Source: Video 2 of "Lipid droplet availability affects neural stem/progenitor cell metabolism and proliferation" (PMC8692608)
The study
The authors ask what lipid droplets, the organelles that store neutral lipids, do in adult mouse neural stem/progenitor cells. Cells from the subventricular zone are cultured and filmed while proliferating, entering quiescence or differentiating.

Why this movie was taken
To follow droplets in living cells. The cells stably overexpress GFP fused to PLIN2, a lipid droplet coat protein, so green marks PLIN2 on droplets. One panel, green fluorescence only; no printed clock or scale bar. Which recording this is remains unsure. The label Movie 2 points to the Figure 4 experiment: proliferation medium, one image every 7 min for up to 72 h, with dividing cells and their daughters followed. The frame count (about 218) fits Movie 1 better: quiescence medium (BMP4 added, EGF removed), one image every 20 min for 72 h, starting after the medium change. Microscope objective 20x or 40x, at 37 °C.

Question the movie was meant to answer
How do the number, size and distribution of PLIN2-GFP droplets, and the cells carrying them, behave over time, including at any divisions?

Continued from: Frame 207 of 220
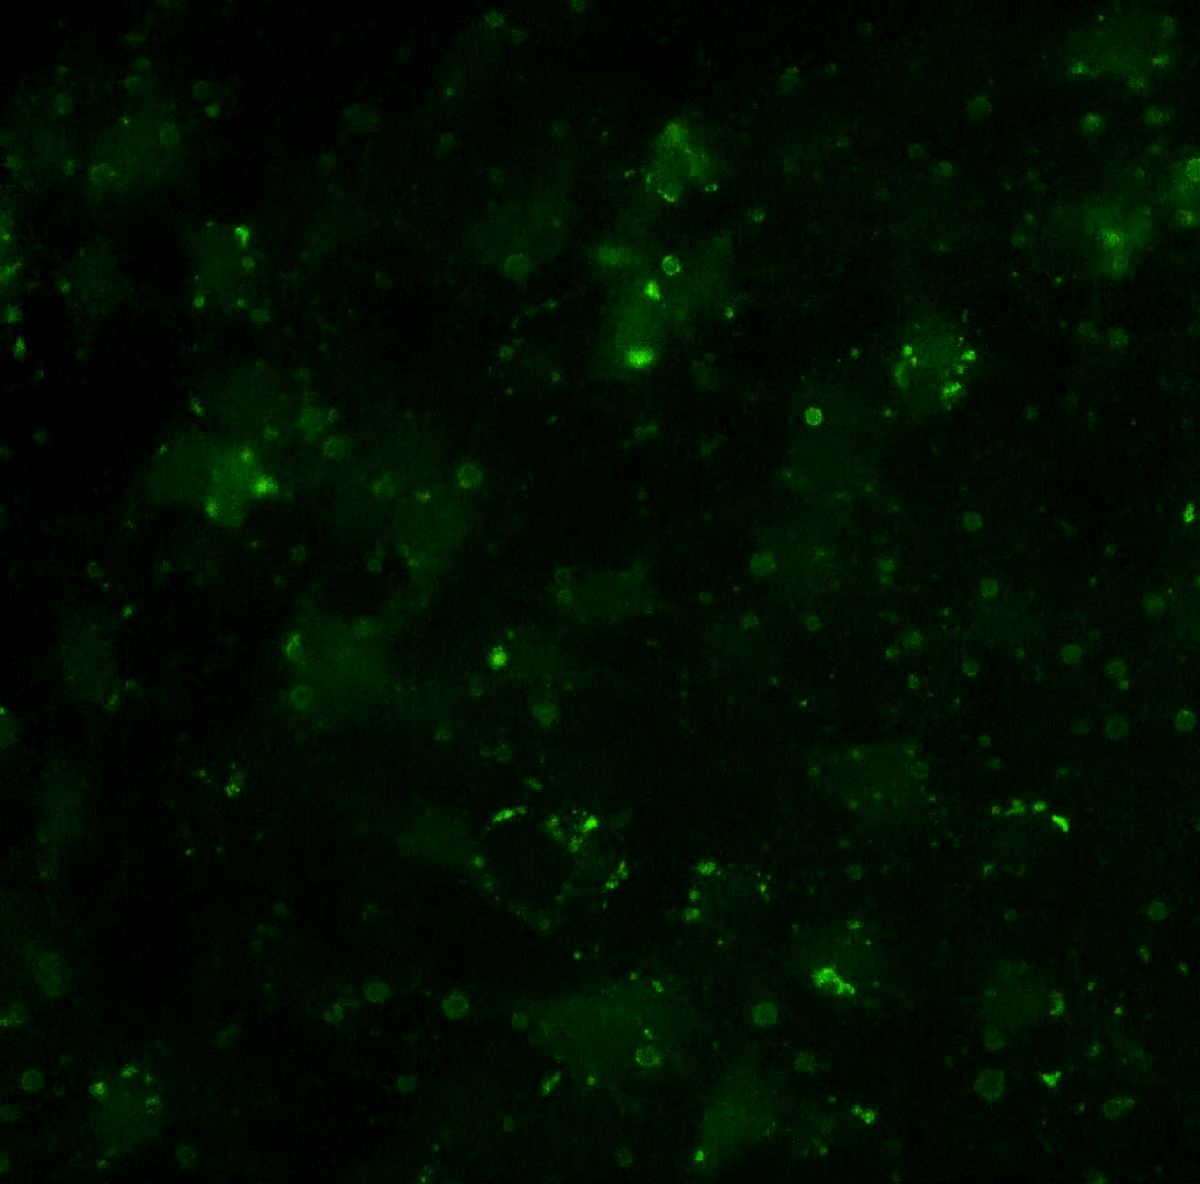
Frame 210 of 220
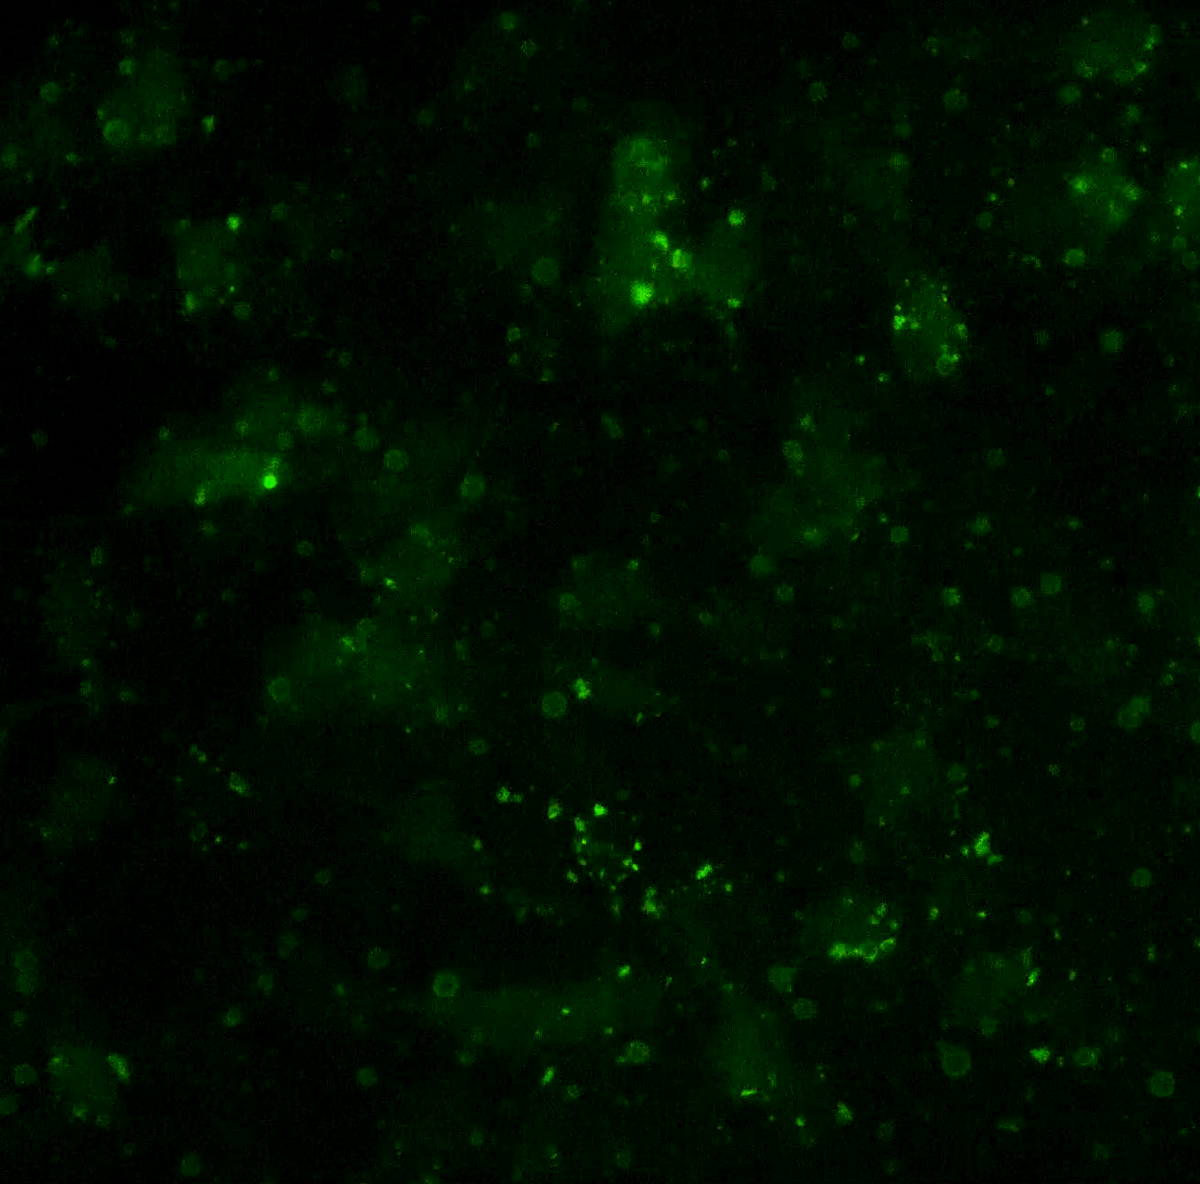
The progenitors continue to open and close droplet clusters at different rates, and no division is evident. The droplet-rich daughter low in the field spreads its inherited mass: a few joined spots become a row along one margin, then an arc that partly encircles the body by frame 210. Its compact share at cytokinesis therefore probably held many droplets. Nearby, another carrier does the reverse, pulling an extended row into one tight group, so these shifts look local to each cell rather than a culture-wide response.

The central carrier's rear patch advances towards its forward spots, which barely move, and the gap between them roughly halves. Rear retraction carrying an attached droplet group, probably by actomyosin contraction, would explain this. The cell now overlaps the neighbour ahead, so the tall joint body is not evidence of division.

The larger-store daughter's clumps reopen into many small droplets before partly regrouping on opposite sides, which makes the fusion I left open at frame 207 less likely.

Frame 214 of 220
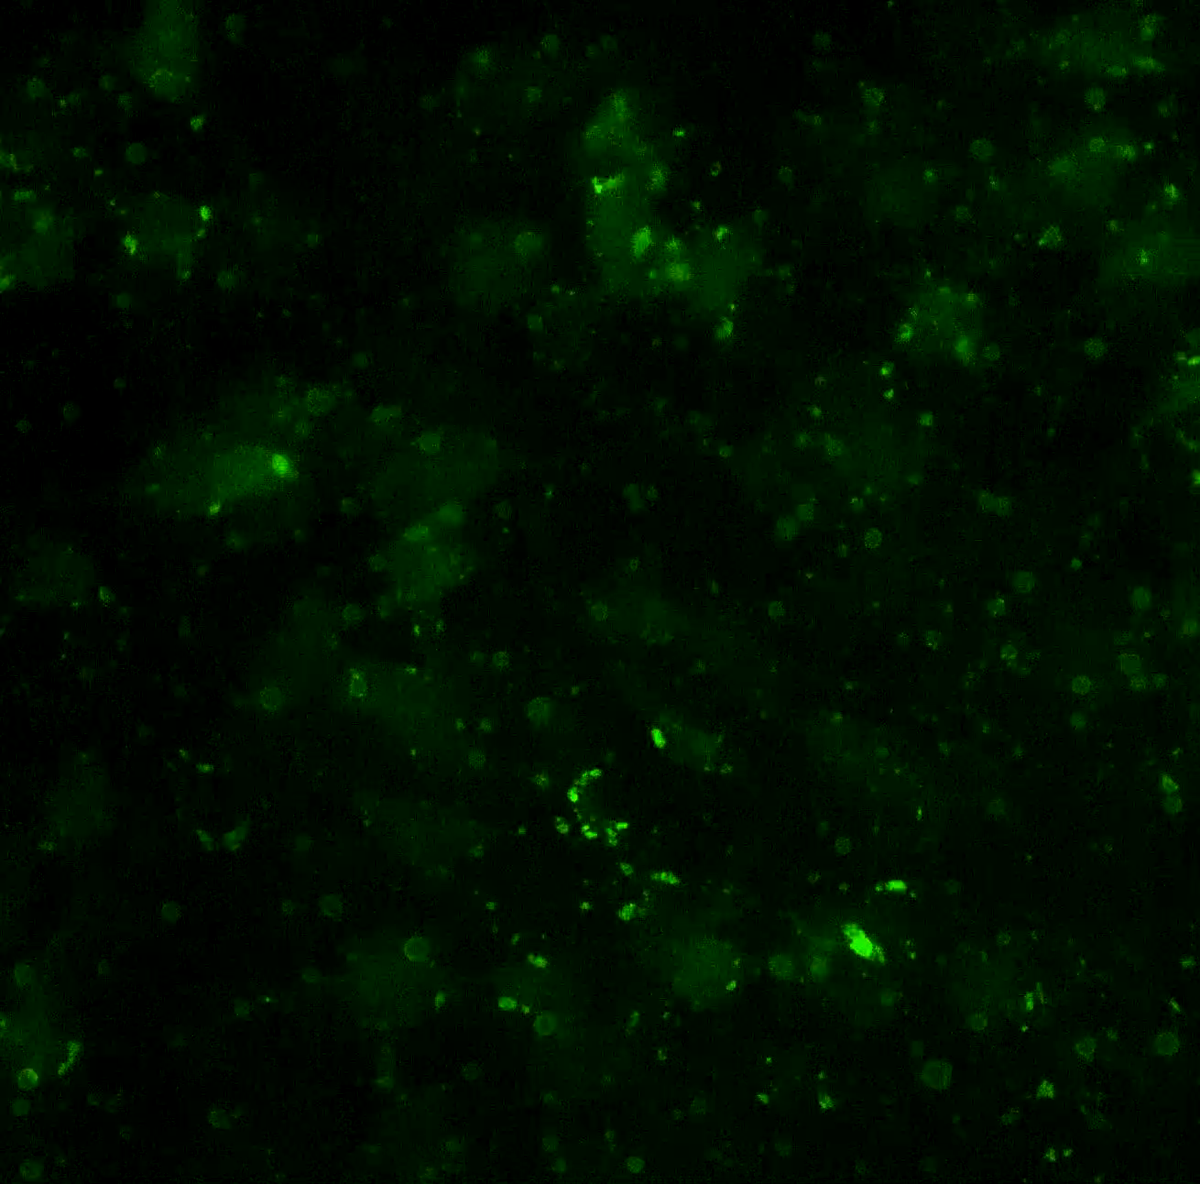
The droplet-rich daughter low in the field re-collects its store, completing a cycle of dispersal and clustering without dividing. Its arc shifts to one side of the body by frame 212, then condenses into a single bright mass at 213 that elongates obliquely by 214. Inward transport, probably along microtubules, would brighten the patch by stacking coated droplets, so brightness here need not mean more lipid. Fusion is possible, but this store has reopened before.

A neighbouring carrier instead draws scattered droplets into a crescent beside a dark centre, probably its nucleus. Another hazy cell migrates away with one bright patch at its rear, preserving droplet polarity as it moves.

The central carrier's rear patch reaches its forward spots by about frame 212, consistent with continued rear retraction. A bright bar then forms higher in the joint body, but overlap prevents assigning it to either cell. The larger-store daughter looks hazier with less distinct droplets, more likely rounding or focus than lipolysis.

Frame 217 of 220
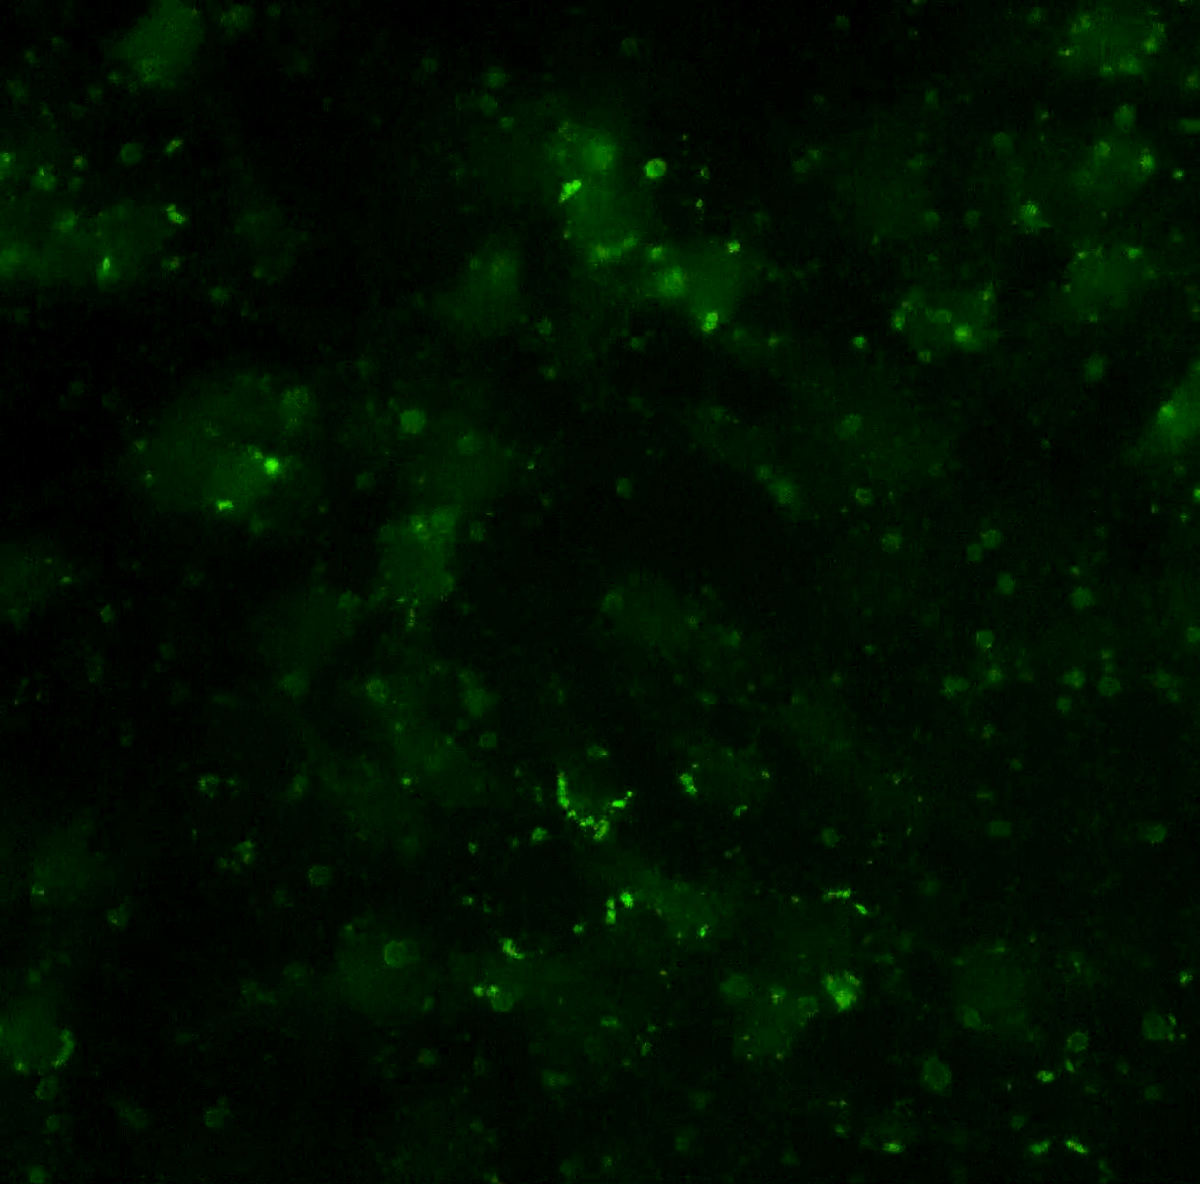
The droplet-rich daughter low in the field reopens the store it had just condensed. Its single bright mass shortens and stays compact at frame 215, loosens into several adjoining strands by 216, and is a smaller, dimmer patch of clumps by 217. Unstacking of separate coated droplets explains this better than fusion followed by renewed fission, so the fusion I left open at frame 214 is less likely. The falling brightness need not mean lipolysis, since spread droplets, or droplets slipping out of focus, give less signal per patch. A thin bar beside it also breaks into separate spots, though I cannot say whether it belongs to the same cell.

The neighbouring carrier keeps its crescent of small droplets, but the arc shifts around the dark centre until its open side faces a different way. Transport around the nucleus, or rotation of the cell's contents, could do this without changing the store.

In the central joint body, the bright bar moves with the upper part as it shifts away from the lower neighbour, so it probably belongs to that upper cell. No division is evident.

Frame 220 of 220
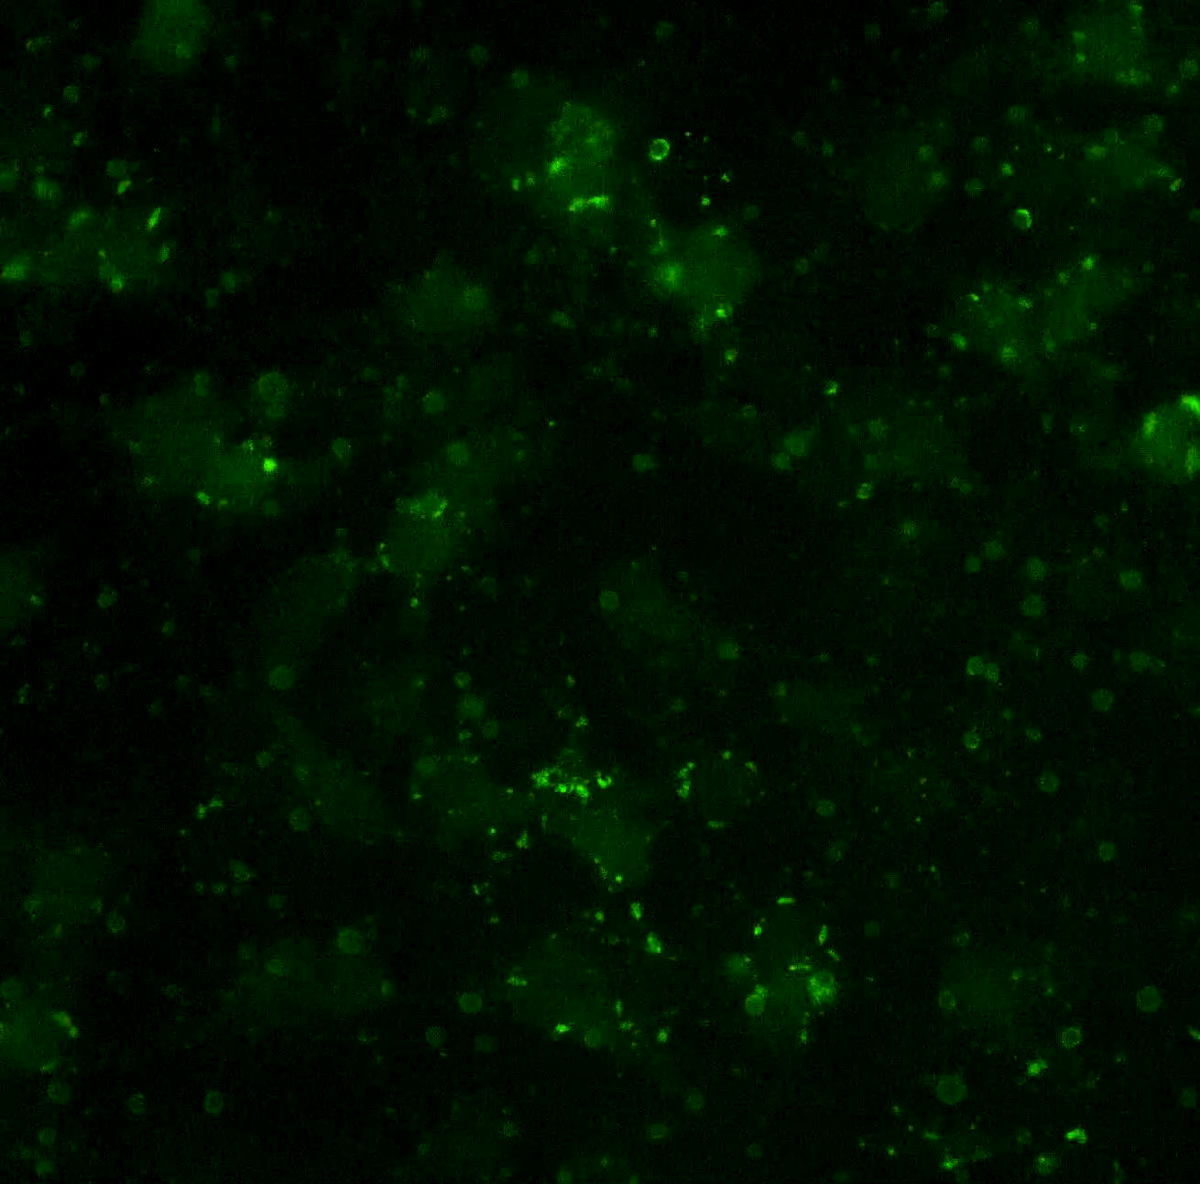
The progenitors end the movie still moving and rearranging sizeable droplet stores, with no division evident. The droplet-rich daughter low in the field keeps a bright clump on one side, stretched into a band at frame 219 and rounder by 220, while other spots spread around the same hazy body. The thin bar I could not assign at frame 217 probably belongs to this cell, since its separated spots now help outline that body.

The neighbouring carrier's crescent remains cup-shaped through frame 219, then flattens into a short band. Meanwhile a hazy cell moves up against it; that cell's droplets shift from its side to a trailing string, probably because its body advances past them. The new contact is therefore not division.

In the central upper cell, the lower droplet arc moves upward as the body shortens, consistent with rear retraction. Repositioning, more than clear gain or loss, explains these changes, though PLIN2 signal cannot exclude slow lipid turnover.

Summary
Neural stem/progenitor cells store neutral lipid in PLIN2-coated droplets, carry that store as they migrate and pass it on when they divide. The interval is most likely 20 min, so the movie spans about 73 h: the companion file bears the title of the 7-min division experiment, and here rounding and splitting take only one or two frames, implausibly fast at 7 min. That would make this the quiescence recording, with BMP4 replacing EGF, though nothing in the movie itself shows the medium.

Compact groups with unequal stores (frame 3) merge by frames 6 to 7 and disperse by frame 31. PLIN2 haze fades unevenly while droplets persist. Droplets then repeatedly cluster, ring a probable nucleus and scatter as cells extend processes and move. Microtubule motors probably drive much of this.

Divisions occur throughout, about nine in all: rounding near frames 21 and 67 (probable), then 48, 106, 141, 158, 174, 181 and 203 (better supported, 174 least so). Rounding concentrates PLIN2 haze two- to three-fold or more and can obscure droplets, which reappear as cells respread. Cell bodies become more numerous, although cells also enter and leave. If BMP4 is present, some cells still divide at about 60 to 68 h, whereas other mouse neural stem cell cultures had no detectable S/G2/M cells after 3 days in BMP4 [PMC8110534]; arrest here would be delayed or incomplete. At frame 220 the cells are still moving and rearranging their stores.

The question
The movie answers this partly. Distribution is clearest: droplets persist and change arrangement in migrating cells (frames 59–143, 187–220). Droplets also pass through division, sometimes nearly equally (about 55:45 by PLIN2 signal, frames 158–175) and sometimes not (about 70:30 at 182–189; about three-quarters to one daughter at 204).

Number and size are only partly resolved. Bright small PLIN2 spots in the field fall from about 230 at frame 3 to 140 at 87, then rise to about 450 at 220; larger, dim disc- or ring-like objects go from fewer than 25 per frame before frame 90 to over 160. They persist from frame to frame, so they are real PLIN2-bearing objects, but cell number also rises, clusters merge below resolution, and defocus could turn droplets into discs. PLIN2-GFP does not measure lipid content, so the movie cannot show storage or consumption per cell, nor whether droplet load influences division.

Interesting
1. Droplet position before mitosis may set inheritance. A store already gathered at one end goes mostly to one daughter at frame 204, whereas droplets spread around the margin at 158 were shared more evenly. I am fairly confident of the unequal split, but not that it is regulated. Volumetric imaging with a neutral-lipid dye across many divisions could test it against random partitioning, and daughter cycle lengths would show whether it matters.

2. Clustering is reversible. The droplet-rich daughter opens its store by frame 210, condenses it by 213 and reopens it by 217. I am confident of the regrouping, less so of the mechanism. Clustering might bring droplets near mitochondria or limit lipase access. Microtubule or dynein inhibition, combined with mitochondrial labelling, could test this.

3. Droplets mark cell polarity without fixing it. The lower carrier trails its bright droplet, then sends a new process from that end and reverses (frames 176–186); the central carrier's rear patch stays compact while its forward droplets scatter (187–207), then nears them (207–212). Local anchoring plus rear retraction is plausible; confidence is moderate because cells overlap. Labelling vimentin, microtubules and the centrosome, then inhibiting myosin, could separate anchoring from passive trailing.

